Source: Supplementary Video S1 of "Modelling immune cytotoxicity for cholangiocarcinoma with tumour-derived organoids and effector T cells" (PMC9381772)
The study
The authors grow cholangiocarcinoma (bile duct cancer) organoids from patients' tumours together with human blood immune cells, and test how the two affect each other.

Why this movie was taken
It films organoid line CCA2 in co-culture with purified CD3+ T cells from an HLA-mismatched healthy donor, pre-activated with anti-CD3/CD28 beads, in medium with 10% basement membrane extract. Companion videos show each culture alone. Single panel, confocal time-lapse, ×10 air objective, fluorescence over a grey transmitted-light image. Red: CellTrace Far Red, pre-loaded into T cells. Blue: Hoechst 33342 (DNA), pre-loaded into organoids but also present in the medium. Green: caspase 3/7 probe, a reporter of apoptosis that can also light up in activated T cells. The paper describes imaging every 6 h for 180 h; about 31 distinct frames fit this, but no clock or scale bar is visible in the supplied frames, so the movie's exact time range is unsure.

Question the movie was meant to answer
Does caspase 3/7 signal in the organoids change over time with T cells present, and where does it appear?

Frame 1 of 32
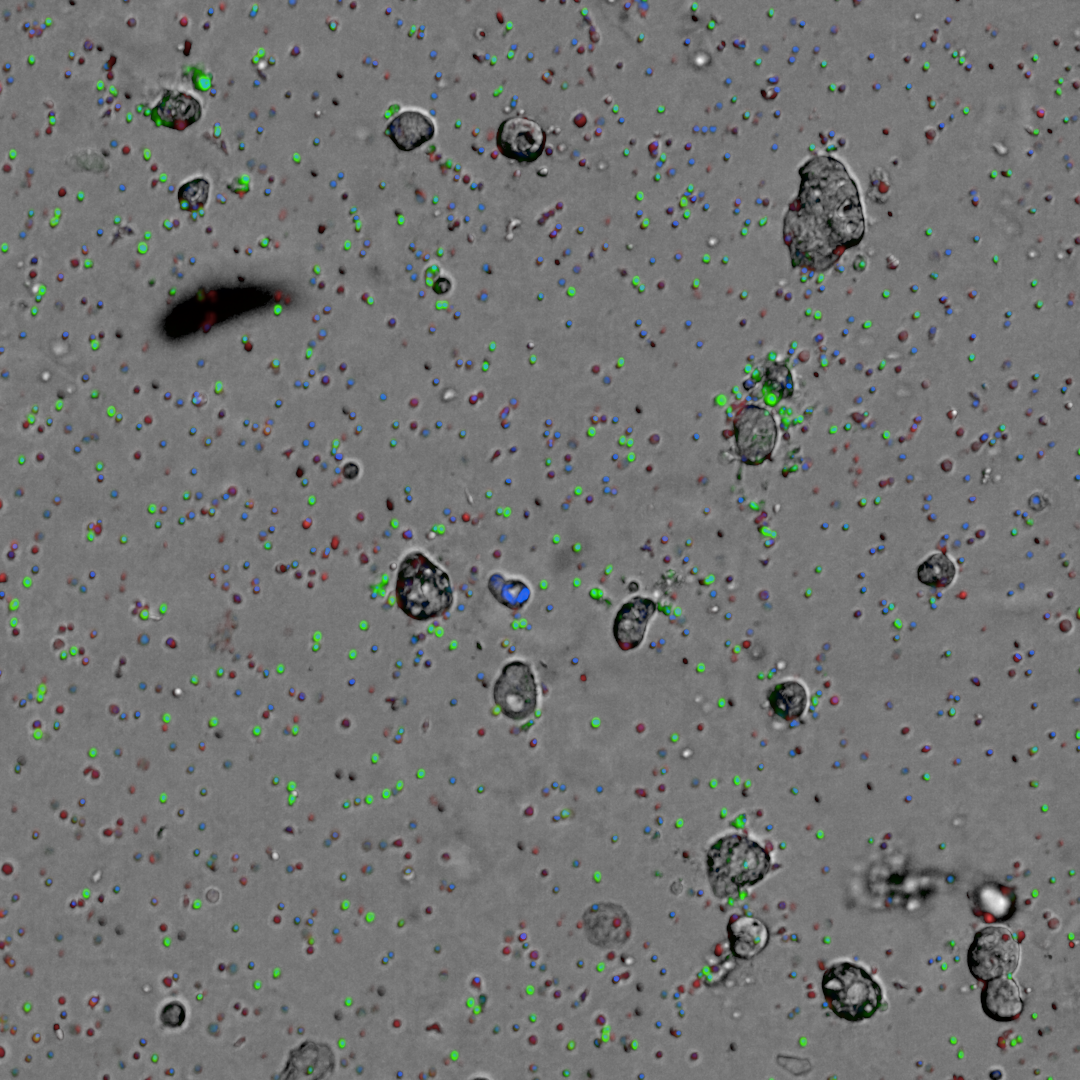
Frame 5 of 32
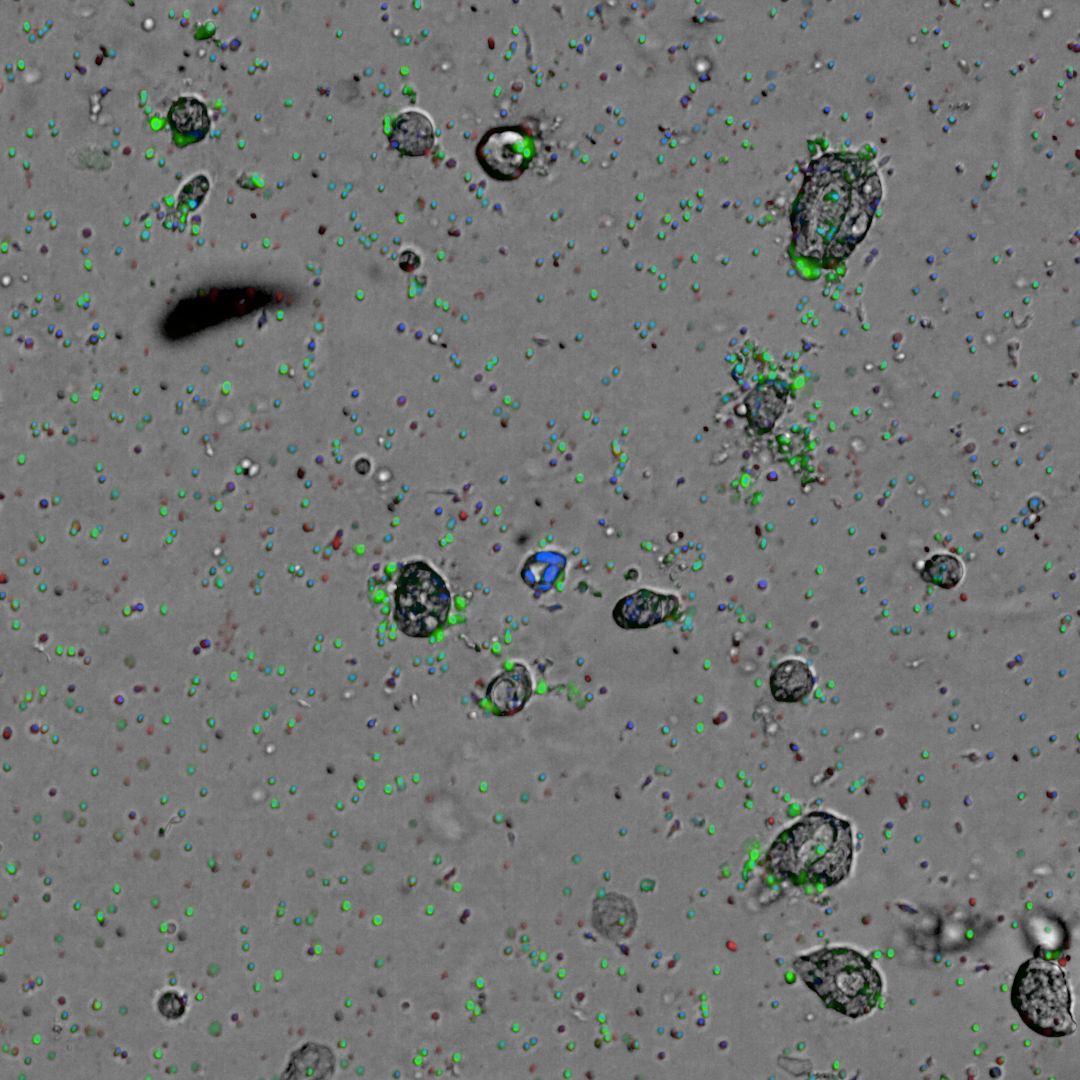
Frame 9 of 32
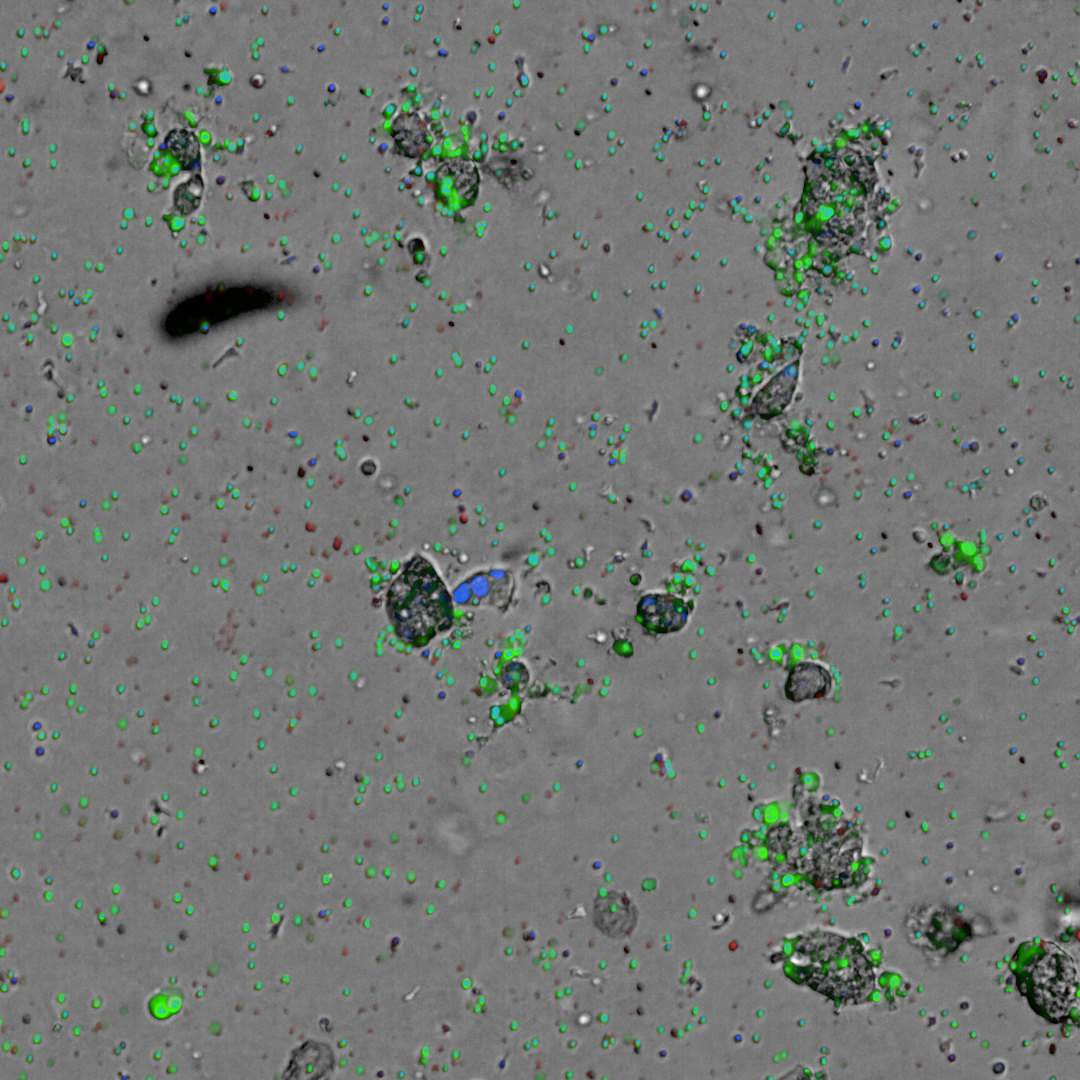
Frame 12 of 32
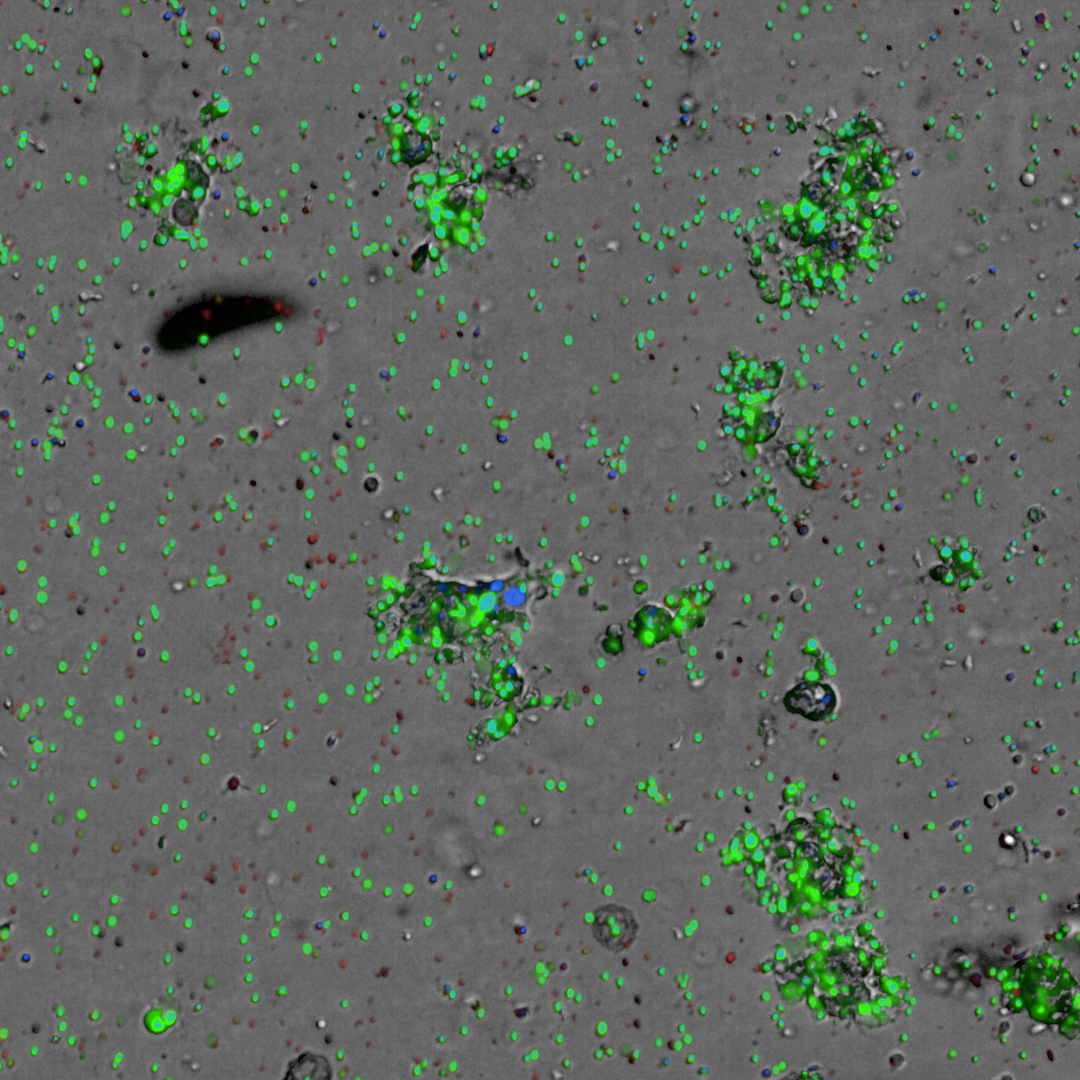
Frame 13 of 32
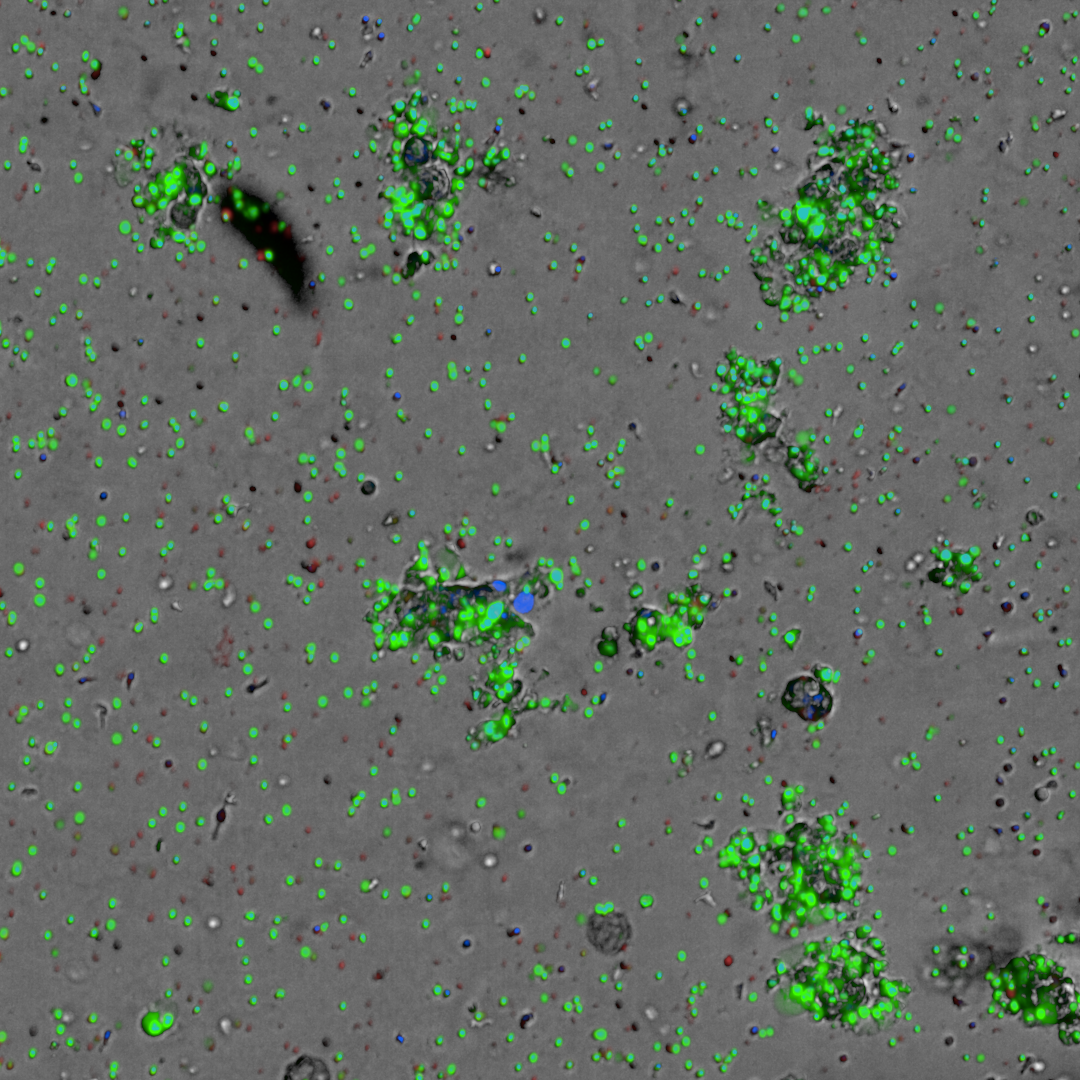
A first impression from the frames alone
A cyst that attracts almost no caspase-positive cells starts to die only after joining an attacked neighbour. Seen: from frame 1 to 9 the cyst has almost no caspase-positive cells on its surface, while the organoid one cyst-length away carries a growing rim of them. The cyst elongates toward that organoid, touches it by frame 9 and is joined by frame 10. A large caspase-positive, Hoechst-bright body appears exactly at the junction at frame 11, and the remaining Hoechst-bright part stays mostly caspase-poor until at least frame 25. Known: T-cell engagement depends on HLA, adhesion ligands and death-receptor ligands, which can differ between clones of a tumour line. Inference: this cyst may be poorly recognised by T cells and lose protection by contact, through spillover of T cells, local cytokine or death of the shared junction. Small size and chance could also explain sparse attachment, and this is one cyst.

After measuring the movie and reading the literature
Small cyst's late death has ordinary explanations
One tiny, brightly DNA-stained tumour cyst had few apoptosis-positive cells on it and lost one of three visible nuclei soon after touching a neighbour, but two of ten other organoids had as little contact on average, three others died without joining anything, and the cyst's other two nuclei stayed apoptosis-poor to the end.

What could not be tested comes first: T-cell arrivals and dwell times, HLA and adhesion stains, and labelled subclones. Any statement about recognition or lost protection is therefore untested, and it rests on one cyst.

The file starts mid-experiment. Frame 29 is time zero, followed by 30, 31, 32 and 1 to 27; Fig. 3e, which shows this same cluster at 0, 90 and 180 h, fixes the order. The cyst touches its neighbour at about 72 h, has joined it by 78 h, and one cell is dying at 84 h.

The event is real. Of three visible Hoechst-bright nuclei, the leading one is replaced at frame 11 by a caspase-positive body about 18 px away; the other two keep their area and Hoechst signal. The dying cell was probably the cyst's own. But "starts to die" is too strong: the two remaining nuclei stay bright and largely caspase-poor to 180 h inside the T-cell cluster.

Special sparing is not supported on average. Caspase-positive area per perimeter is 2.3 times random for the cyst, 6.3 for the neighbour, and 1.9 and 2.4 for two of ten comparison organoids. Against this, in the last two frames before contact the cyst is the lowest of eight measurable organoids, so it did lag behind late.

The link with joining is weak. Three unjoined organoids died or broke up: a size-matched, equally uncontacted one before the cyst, a sphere at frame 6 and another around frames 14-15. In a second joining pair, caspase signal preceded contact. Against this, in two of three joining events followed, caspase near the seam came after joining. One of those was in Video S2, where there are no T cells and caspase also rose across the whole field.

The best reading, about 65%, is that a small moving cyst met few T cells and then entered a dense attack zone. Chance is inferred, not shown. What remains unusual is the dye: from frame 31 to 14 the cyst holds the only large plain-blue nuclei in the field. That may mark low efflux or a non-dividing state, possibly linked to lower susceptibility.

The nearest paper opened shows stable clone-to-clone differences in T-cell targeting within one organoid culture. Weak bystander killing and organoid fusion in soft gel are also published. New is only one dye-retaining cyst, without a mechanism. The source paper pictures the cluster but the passages I found do not discuss it.

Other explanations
1. Cyst poorly recognised, protection lost by contact (first reader): about 8%. For: lowest contact of 8 at f7-f8, timing, place. Against: average contact equals 2 of 10 others and is not below random; 2 of 3 nuclei survive after joining, so protection was not simply lost.
2. Cyst is a distinct, less susceptible state or clone, joining irrelevant: about 15%. For: from f31 to f14 it holds the only plain-blue Hoechst objects above 100 px in the field (one other object of 101-109 px at the large organoid, f15-f19); two nuclei persist to 180 h. Against: n=1; bright Hoechst may only mean low efflux or no division; no markers.
3. Death caused by joining itself: about 9%. For: in S2, without T cells, a pair joins at f17-18 and specks appear near the seam from f20, 35 rising to about 150-180 px. Against: specks, not a whole cell; caspase in the whole field rises too, 344 to 4696 px over f15-f31; in B-C caspase precedes joining.
4. Junction body from the neighbour: about 3%. Neighbour nuclei are dim and the bright-nucleus count falls by exactly one, but dying dim organoids can show bright nuclei (lower organoid f7), so not excluded.

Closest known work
Nearest: PMC9849137 (BEHAV3D, passages opened): subclones of one breast cancer organoid culture have stable, different T-cell targeting, and type I interferon can prime resistant organoids. Same: organoid-to-organoid difference in killing. Differs: engineered T cells, many organoids, no joining. PMC8771540 (passages opened): mixing antigen-high and antigen-low colon organoids gives weak, IFN-gamma-dependent bystander killing by caspase-3 imaging. Differs: T-cell engager, known antigen, no physical joining. PMC8097322 (passages opened): airway organoids fuse spontaneously, more with less Matrigel. Differs: tissue, no T cells. PMC8410835 (abstract only): additive cytotoxicity by serial hits. Left as new: one Hoechst-retaining cyst whose bright nuclei persist in a T-cell cluster; no mechanism.

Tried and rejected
Splice or focus artefact: rejected for the event. First contact count merged attached T cells into organoid masks; it gave the cyst 8 caspase-positive cells against 4.6 expected, f30-f6. Repeated with green excluded and random-placement controls: it picks out the visibly attacked organoids. Caveats there: the cyst's f7-f8 positions were seeded by hand; a2 at f8 jumped to A's mask and is excluded from the f8 comparison (its mean of 2.21 includes that frame); C and B are lost after f6. An automatic search for caspase-positive Hoechst bodies missed the visible f11 ring, so its negatives count for nothing; I used nucleus counts and the panels. Caspase timing in C, 'far', SE and the sphere was judged by eye. Limits: one cyst, 6 h sampling, projected fluorescence, green marks T cells as well as dying cells.

